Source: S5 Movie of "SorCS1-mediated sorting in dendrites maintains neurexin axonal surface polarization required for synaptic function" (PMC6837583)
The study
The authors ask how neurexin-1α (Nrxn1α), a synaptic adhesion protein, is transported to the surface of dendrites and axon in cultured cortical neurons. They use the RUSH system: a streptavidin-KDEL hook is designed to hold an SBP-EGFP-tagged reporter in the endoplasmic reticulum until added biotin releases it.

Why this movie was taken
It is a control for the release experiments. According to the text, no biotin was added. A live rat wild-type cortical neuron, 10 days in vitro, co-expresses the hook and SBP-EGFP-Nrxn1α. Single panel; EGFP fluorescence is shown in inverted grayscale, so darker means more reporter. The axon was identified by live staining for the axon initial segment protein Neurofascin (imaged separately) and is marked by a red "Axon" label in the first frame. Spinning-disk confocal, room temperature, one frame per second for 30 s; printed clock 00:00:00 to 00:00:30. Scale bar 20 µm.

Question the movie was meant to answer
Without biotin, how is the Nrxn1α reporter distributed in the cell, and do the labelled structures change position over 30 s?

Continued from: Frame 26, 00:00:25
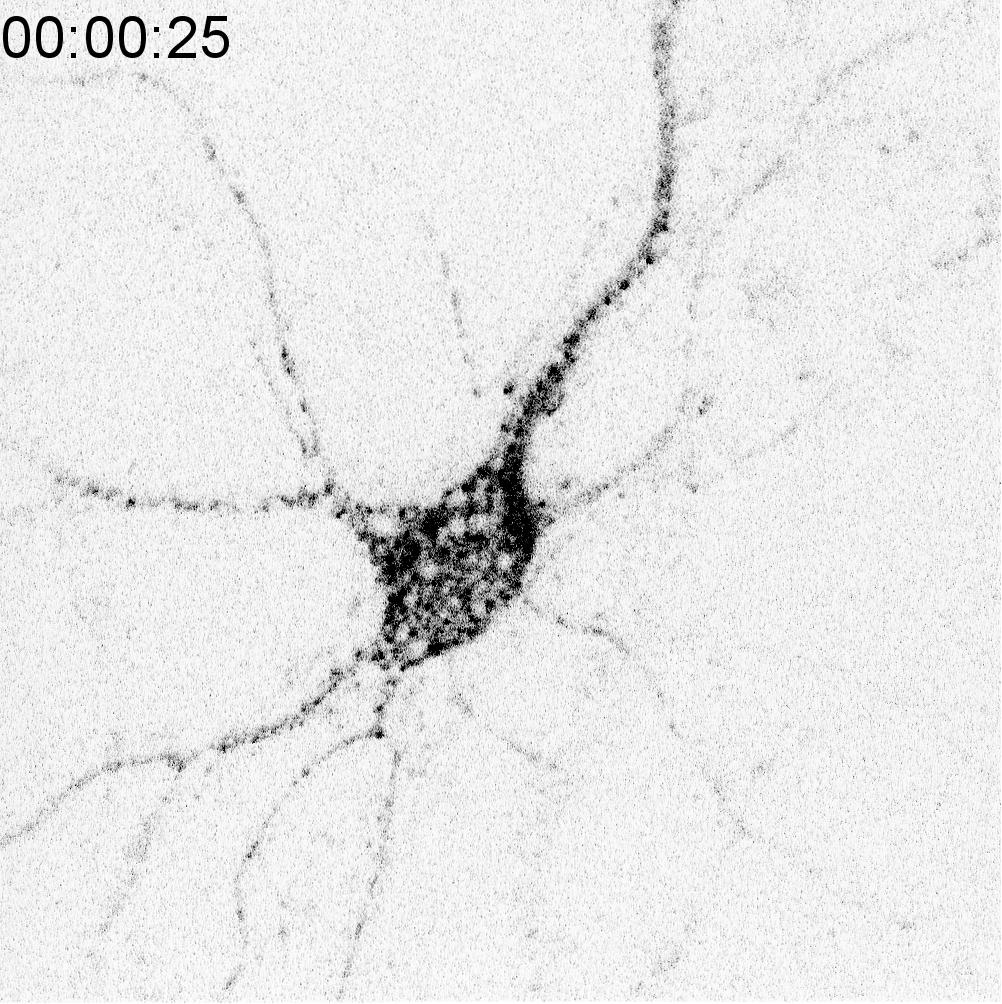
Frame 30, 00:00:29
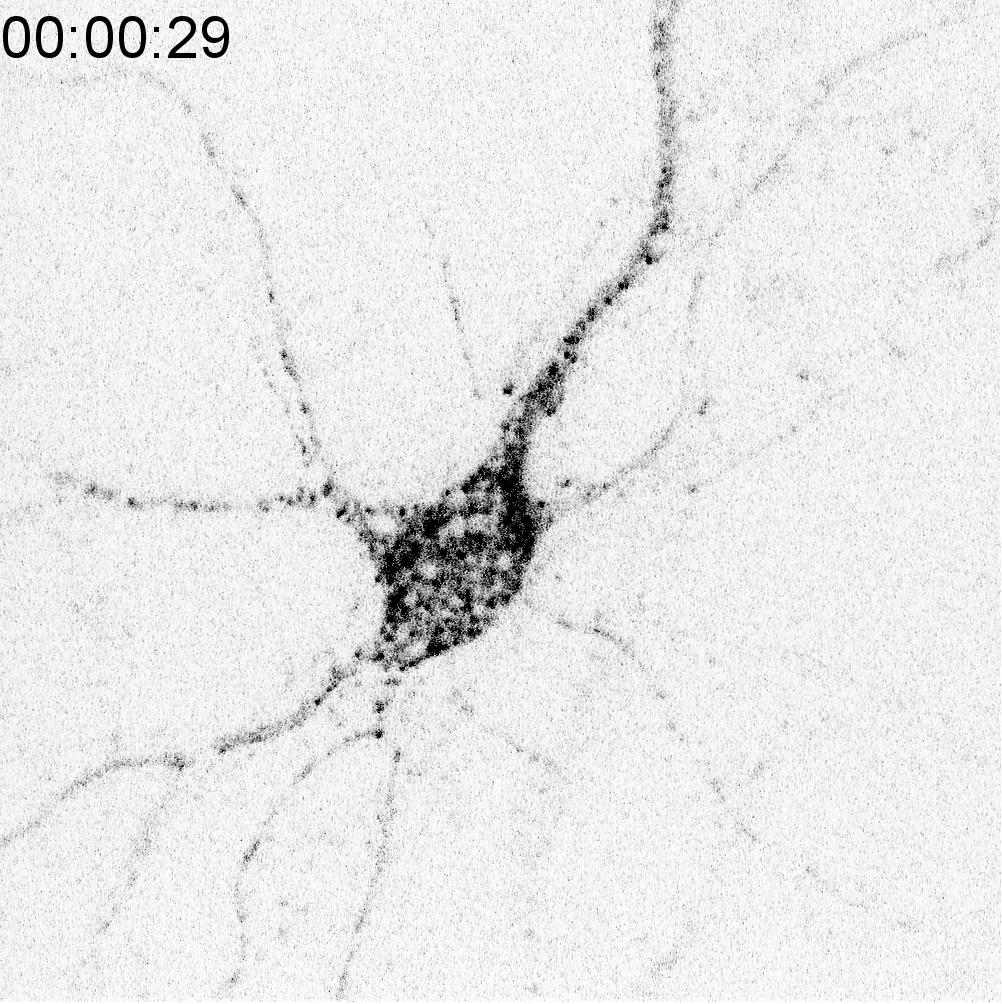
The neuron reaches 29 s with neurexin-1α still held and no visible net export, which is what a working ER hook predicts. The main beads along the thick dendrite and thin beaded dendrites, and the isolated spot beside the thick dendrite, have kept their places, and the soma has no compact Golgi-like patch.

Reporter signal has fallen by about 9 to 10% in both soma and thick dendrite. The fall began only after about 11 s, whereas steady bleaching would be expected from the start. The far ends of some processes on one side of the cell dim too, while the proximal axon and a fine process on the other side brighten modestly. This pattern favours a slow focus shift, perhaps with some bleaching, over reporter leaving the soma for the axon, particularly as no carrier is seen entering.

The paired strands at the base of the thin dendrite and the space at the soma's lower pole both persist. In the short dendrite below the soma, signal between the beads has weakened gradually while some beads sharpen, without a traceable run.

The record therefore supports retention in a largely stationary network. Without an ER marker it cannot identify every bead, and such a short recording could miss rare or very dim carriers.

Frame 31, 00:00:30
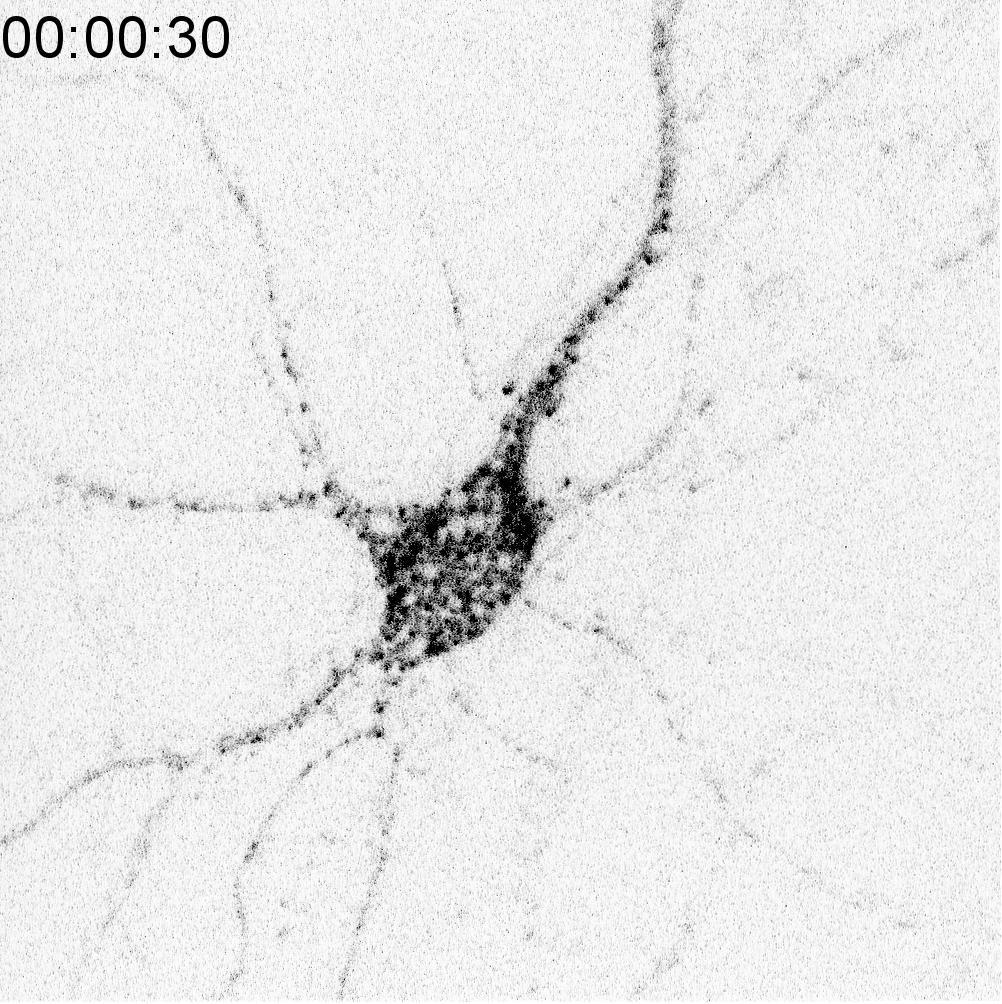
The neuron ends the record with neurexin-1α still held in place, and this last second shows no release. The main beads along the thick dendrite and the isolated spot beside it keep their positions, as do the larger spaces in the soma. The spot beside the axon base is at its clearest, continuing its slow brightening in place without an approach path. Soma and thick dendrite end about 11% dimmer than they began, including where they join, more probably from focus drift with some bleaching than from export.

Over 30 s, then, the reporter stays mainly in soma and dendrites, faint in the axon, with no carrier that can be followed. That fits a hook anchoring it in an ER that may rearrange locally but does not export it noticeably. It also makes leakage a less likely source of any abundant moving carriers after biotin, although this movie alone cannot show that the trapped protein is releasable.

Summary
Neurexin-1α is a membrane-spanning adhesion protein made in the ER, from which it normally passes through the Golgi into motor-driven carriers. Here the streptavidin-KDEL hook should bind its lumen-facing SBP tag and keep it in the ER until biotin is added, as this hook does for other cargo (PMC6175952). At 0 s the reporter fills the soma as a meshwork around unlabelled spaces, continues strongly into the thick dendrite, and is beaded in the thin dendrites and faint in the axon. This pattern persists to 30 s. Distinct beads stay within about 0.2 µm, no spot can be followed along a process, and there is no compact Golgi-like patch, although near-saturation in the soma could hide a small one.

The changes are gradual. The fine somatic mesh slowly loses its starting pattern, while the larger spaces and the paired strands at the base of a thin dendrite persist throughout. Signal in soma and thick dendrite is level until about 11 s, then falls by about 11%. Distal dendrite segments on one side of the cell also dim, while the proximal axon, a nearby spot and a fine process on the other side brighten modestly. A slow focus shift, perhaps with some bleaching, explains this better than export; ER rearrangement probably contributes to the mesh changes.

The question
Without biotin, this neuron keeps the reporter mainly in soma and dendrites, in an ER-like network, with only faint signal in the proximal axon. The main labelled structures do not travel: the same bead series along the thick dendrite and the same isolated spot beside its base are present from 0 to 30 s. In a sister neuron recorded after 22 min of biotin, 30 s is long enough to show carriers running at about 1 to 3 µm/s over tens of micrometres, so their absence here is informative. Many beads in that neuron also stay still, so immobility alone does not identify a bead as ER.

The movie answers distribution and gross mobility clearly for this cell. It answers only partly whether retention is complete: there is no ER or Golgi marker, dim or rare carriers could be missed in 30 s, and one neuron cannot show how consistent the hold is. The lack of Golgi build-up during 30 s is weak evidence, because build-up after biotin takes tens of minutes in another neuron of this study.

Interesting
1. The soma contains many rounded, reporter-free spaces, the larger ones persisting for 30 s. They could be lysosomes, mitochondria or vacuoles, some perhaps caused by overexpression; a biotin-treated sister neuron has even larger ones. Their persistence is certain, their identity unknown. Organelle dyes, and untransfected or low-expressing neurons with an ER marker, would test this.

2. The fine mesh in the lower soma changes pattern steadily over 30 s, faster than the dense ER around it. ER tubules remodelling above or below the nucleus could do this. Confidence is moderate to low, because focus drift could contribute. Fast z-stacks with a nuclear and a second ER marker, with and without microtubule depolymerisation, would separate these explanations.

3. The proximal axon, a spot beside it and a fine process leaving the lower soma brighten modestly without an advancing spot, while the soma dims. ER-held reporter could be spreading along them, but the opposite trend on the other side of the cell makes a focus shift more likely. A cytosolic fill and volume imaging would test for shifts, and photobleaching the process would show whether reporter enters from the soma.

